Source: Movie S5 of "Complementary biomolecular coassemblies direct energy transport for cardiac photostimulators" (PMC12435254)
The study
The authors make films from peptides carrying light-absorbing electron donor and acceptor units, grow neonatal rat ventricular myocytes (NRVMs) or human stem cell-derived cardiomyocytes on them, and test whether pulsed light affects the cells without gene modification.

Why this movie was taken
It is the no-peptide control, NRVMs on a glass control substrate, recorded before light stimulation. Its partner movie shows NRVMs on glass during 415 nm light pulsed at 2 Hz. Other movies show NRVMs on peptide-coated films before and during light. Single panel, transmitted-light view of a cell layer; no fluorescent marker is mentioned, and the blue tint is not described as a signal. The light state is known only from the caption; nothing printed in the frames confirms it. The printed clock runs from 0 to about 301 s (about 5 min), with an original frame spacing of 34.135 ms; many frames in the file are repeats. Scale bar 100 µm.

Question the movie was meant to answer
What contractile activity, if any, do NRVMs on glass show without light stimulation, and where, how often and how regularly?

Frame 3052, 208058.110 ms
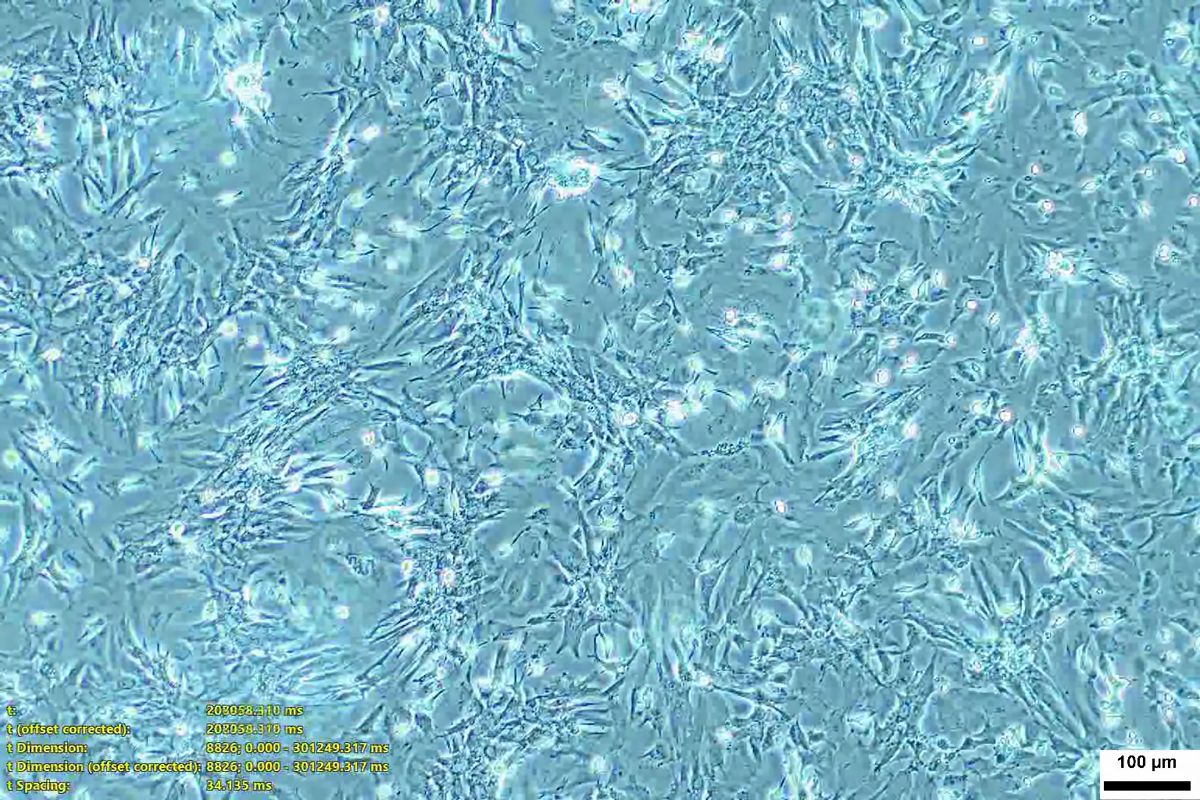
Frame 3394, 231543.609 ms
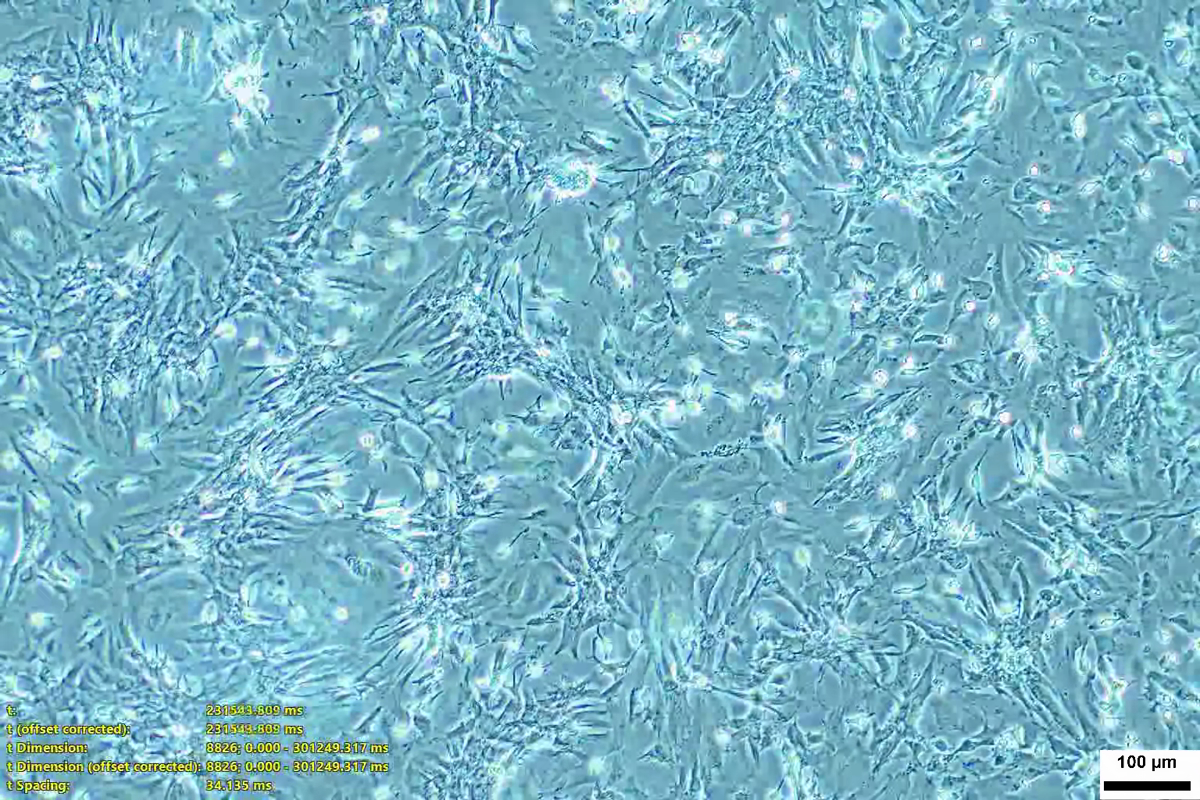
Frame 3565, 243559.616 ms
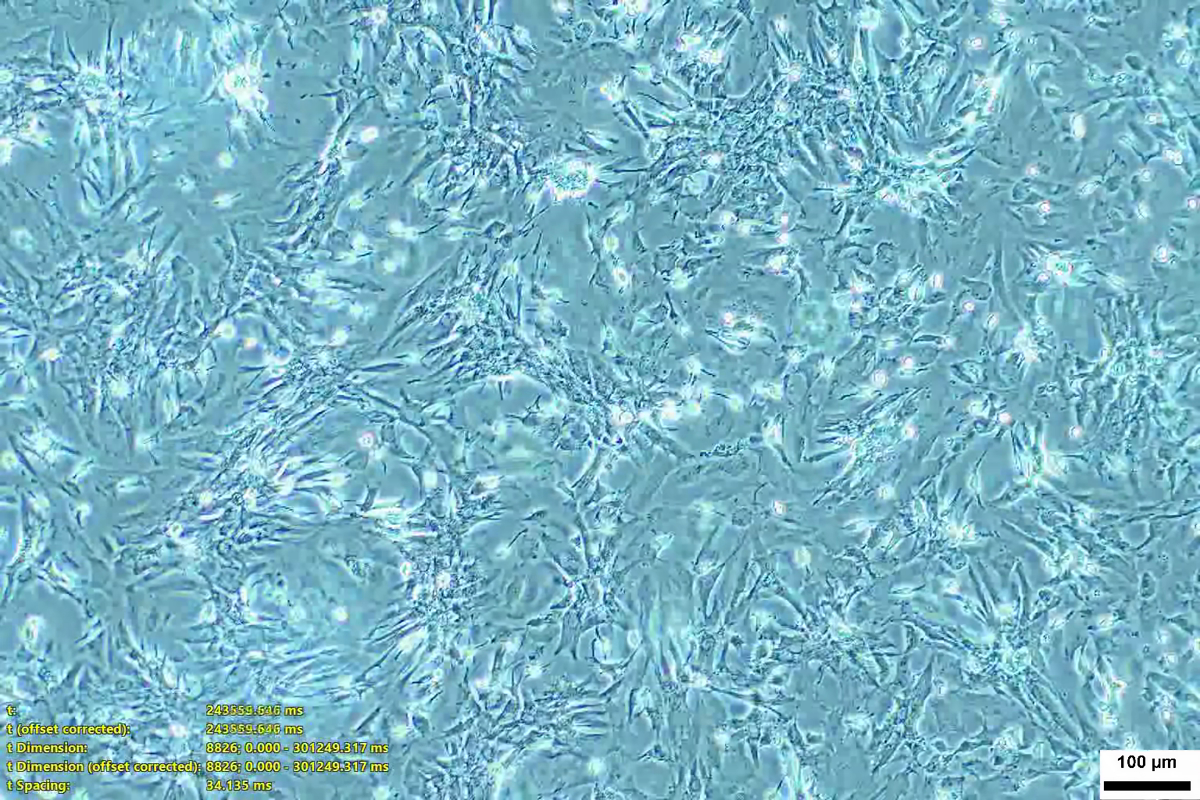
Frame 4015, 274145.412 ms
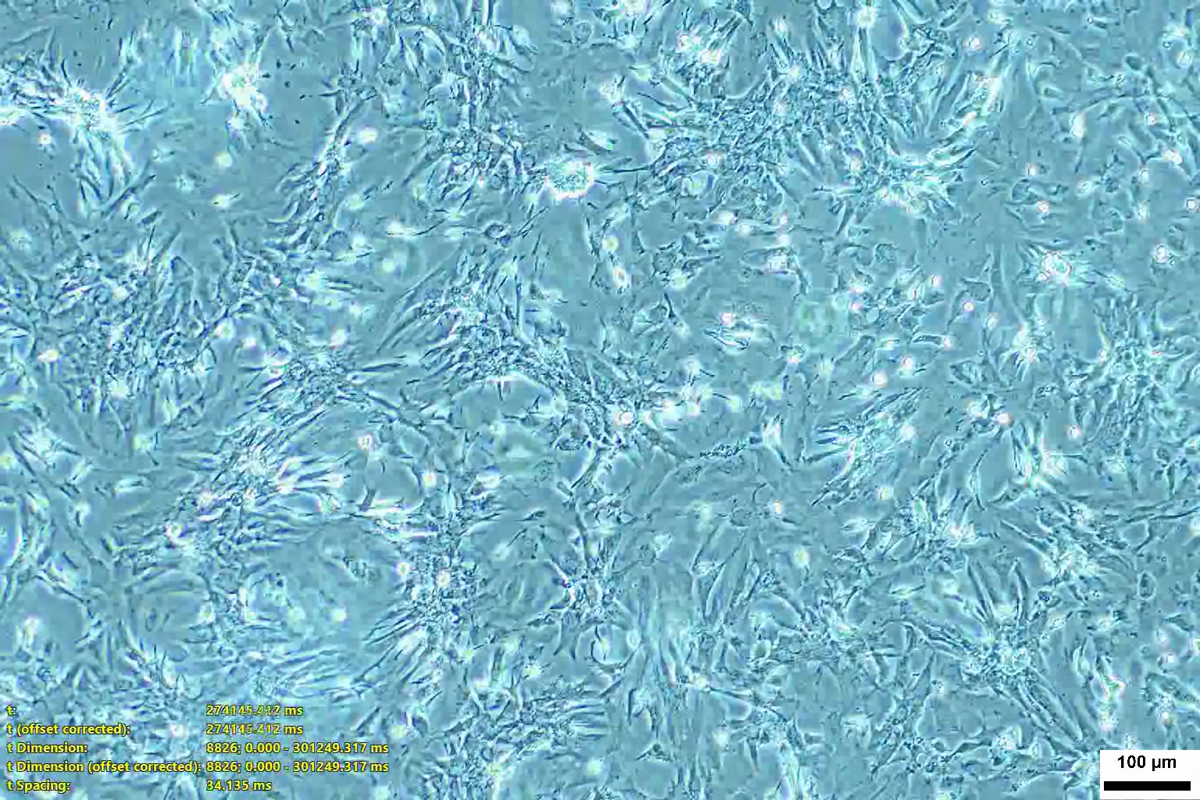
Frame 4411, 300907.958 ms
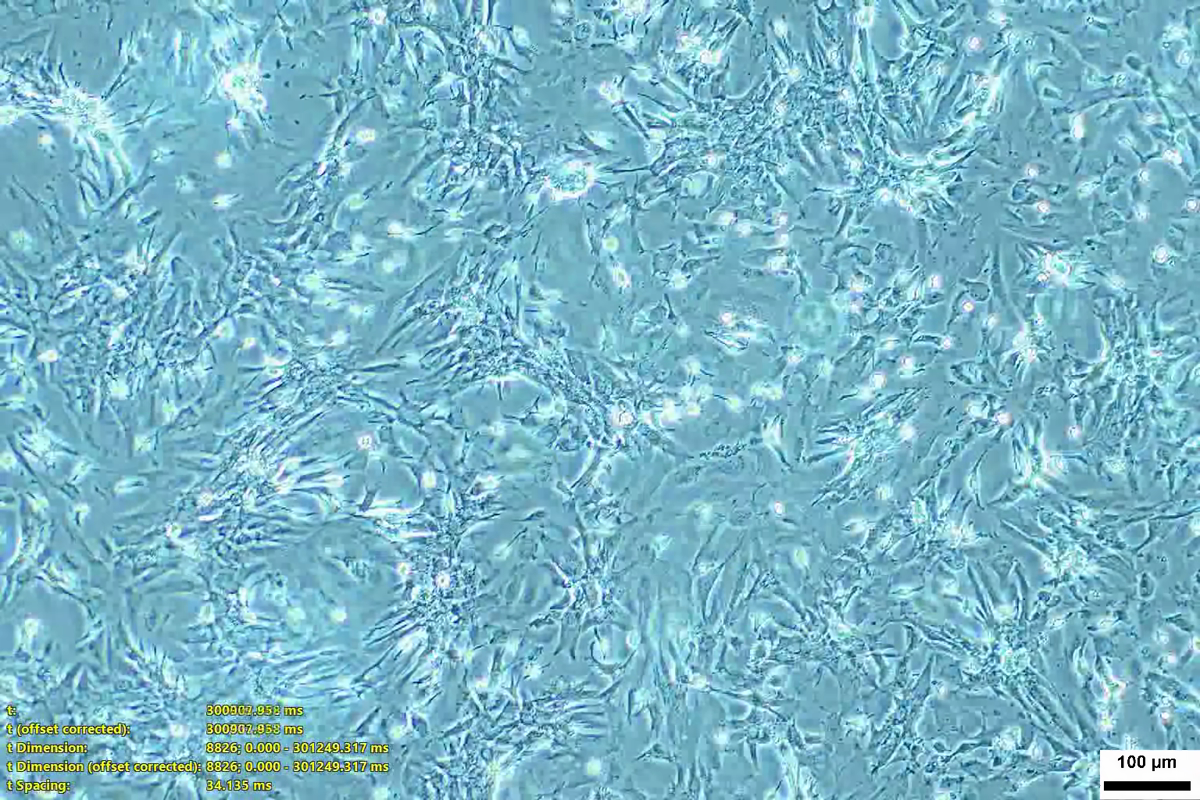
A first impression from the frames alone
Contraction held for about 4 s across many separate bundles, followed by twitches and detachment of two groups. Seen: after a half-amplitude twitch at about 229.3 s, the main network shortens at about 230.9 s and stays drawn in to about 235 s. It partly relaxes and then twitches about four more times. The edge network takes no part. Two groups that recovered from the single twitch begin to fail during the hold. Established: long refractoriness normally prevents fused tetanus in heart muscle, so a multi-second hold is unusual for ordinary paced beats. Inference: fast re-entry with incomplete relaxation, sustained calcium elevation, or beats aliased by the half-second views. If real, it is an arrhythmia-like episode in an unstimulated control.

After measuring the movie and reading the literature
Unstimulated heart cells stay contracted for four seconds
In a control dish of rat heart cells with no light pulses, one beating network once drew in and was found near peak contraction at seven half-second views in a row (3.3 seconds), then partly relaxed and twitched; whether very fast beats or one long contraction caused this could not be tested.

The decisive test, following displacement at 34 ms spacing, could not be run: only every eighth frame opens. What follows is a firm observation with an untested cause.

The control layer is not quietly beating. It rests for long stretches, then one or other of two networks, sometimes both, fires singly or in bursts. In one episode, at 229-243 s, the main network twitches to half amplitude, relaxes to 0.23, climbs through 0.45 and 0.84, and is near peak (0.96-1.05) at seven of seven consecutive views from 231.6 to 234.9 s. In 94% of 49 tracked patches it lets go by 235.4 s. Six sampled peaks follow on a raised baseline that declines slowly. The patches were chosen for moving, and 8-9% of all patches moved. They spread over about 0.7 x 0.5 mm and move in different local directions, as active contraction would. The edge network shows no beat then. Drift and splices do not explain it. Two left-border groups start retracting late in the hold and continue afterwards; cause is not shown.

I favour rapid excitation with nearly fused twitches, at about 0.5. The stepped rise and the shorter unrelaxed bursts in this movie and in S3 fit. Fine texture is lost in six of seven plateau views, while it recovers within one view after eight of nine sampled twitch peaks, hinting at hidden motion. Against this, the first plateau view is sharp, one twitch recovered slowly, twitch peaks at equal displacement lose nearly as much texture, and displacement ripple is only 3-5% and not resolved as beats. Sustained calcium or prolonged depolarisation keeps 0.3. Beats locked to the sampling keep 0.12; a toy model makes that a 1-2% coincidence for regular beats. Re-entry is untested.

The hold occurs once. It was not seen in S1, S6 or the S3 stretches traced; S2 was not traced. S6, the same field under light, shows mainly isolated twitches.

In the passages and figures I read, the paper neither describes nor plots the hold; Figs. S19 and S26 were read as captions only. The nearest opened paper, PMC4452796, reports spontaneous 255 ms re-entry in the same cell type on glass. Incomplete relaxation during fast arrhythmia is known from human atrial tissue (PMC13484016). The classic report on bursting rotors could not be opened. What may be new is a single multi-second hold of one sub-network beside a silent one. I rate it a new case of a known kind, and a caution that one mean beat rate describes this control poorly.

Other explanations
A. Sustained calcium elevation or prolonged depolarisation, about 0.3. For: flat plateau, slow later decline. Against: texture loss, with the limits given above. Not testable here. The paper's example glass calcium trace has small secondary bumps but no multi-second plateau (Fig. 6B).

B. Separate beats with large relaxation between them, locked by chance to the sampling, about 0.12. For: sampling cannot exclude a period of 0.546 s or a simple fraction of it; several later peaks are 1.09 s (two samples) apart; hidden motion on the plateau, if real, also fits this. Against: a toy model of regular beats with random period gives 7 samples within 10% of each other in 1.3-1.9% of cases (twitch shape assumed, not required to sit at peak).

C. Passive pull by the peeling groups, below 0.05. Against: patches 0.7 mm apart move in different directions and 94% let go at 235.4 s while peeling continues. The raised baseline afterwards may well include slow mechanical recovery or slip, since single twitches also leave a tail of about 0.1-0.2.

D. Drift, focus or splice, below 0.03. Against: drift removed, clock even, still patches step about 0.12 px.

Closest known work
Nearest opened: PMC4452796 (passages): neonatal rat cardiomyocyte monolayers; spontaneous re-entry on glass, example period 255 ms by calcium mapping; bursts of faster beats with pauses on PDMS. Same cells and substrate. Differs: no multi-second sustained shortening in the passages read.

PMC13484016 (opened, passages): human atrial engineered tissue; electrical bursts start self-sustained fast, weaker contractions with incomplete relaxation, mean 192 beats/min, seen by video. Same mechanical sign. Differs: species, chamber, 3D, induced.

PMC21500 (Bub 1998, bursting calcium rotors; title from the reference list): could not be opened; a lead only.

PMC9299844 (seen in search only): multiphasic contraction of stem-cell cardiomyocytes on rigid surfaces; not opened.

Left as possibly new: one multi-second, near-peak hold of a sub-network beside a silent one, in an unstimulated glass control.

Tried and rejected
Uncorrected frame correlation was swamped by drift. In-between frames could not be retrieved, so the reader's decisive ripple check cannot be done. Aliasing was bounded by a toy simulation, not excluded. The first sharpness measure was replaced by one normalised per patch and to still patches; neither has a static full-displacement control, and sharpness in the 153-177 s stretch was plotted but its baseline was unstable, so it was not used. S1 gave zero steps: no false detections, but no test of holds. Repeated frames limit S3. My earlier wording that this was the largest event is withdrawn: by share of patches stepping, 28.9 s is larger (0.206 against 0.156), though both networks fired then. Light-off rests on the caption only.

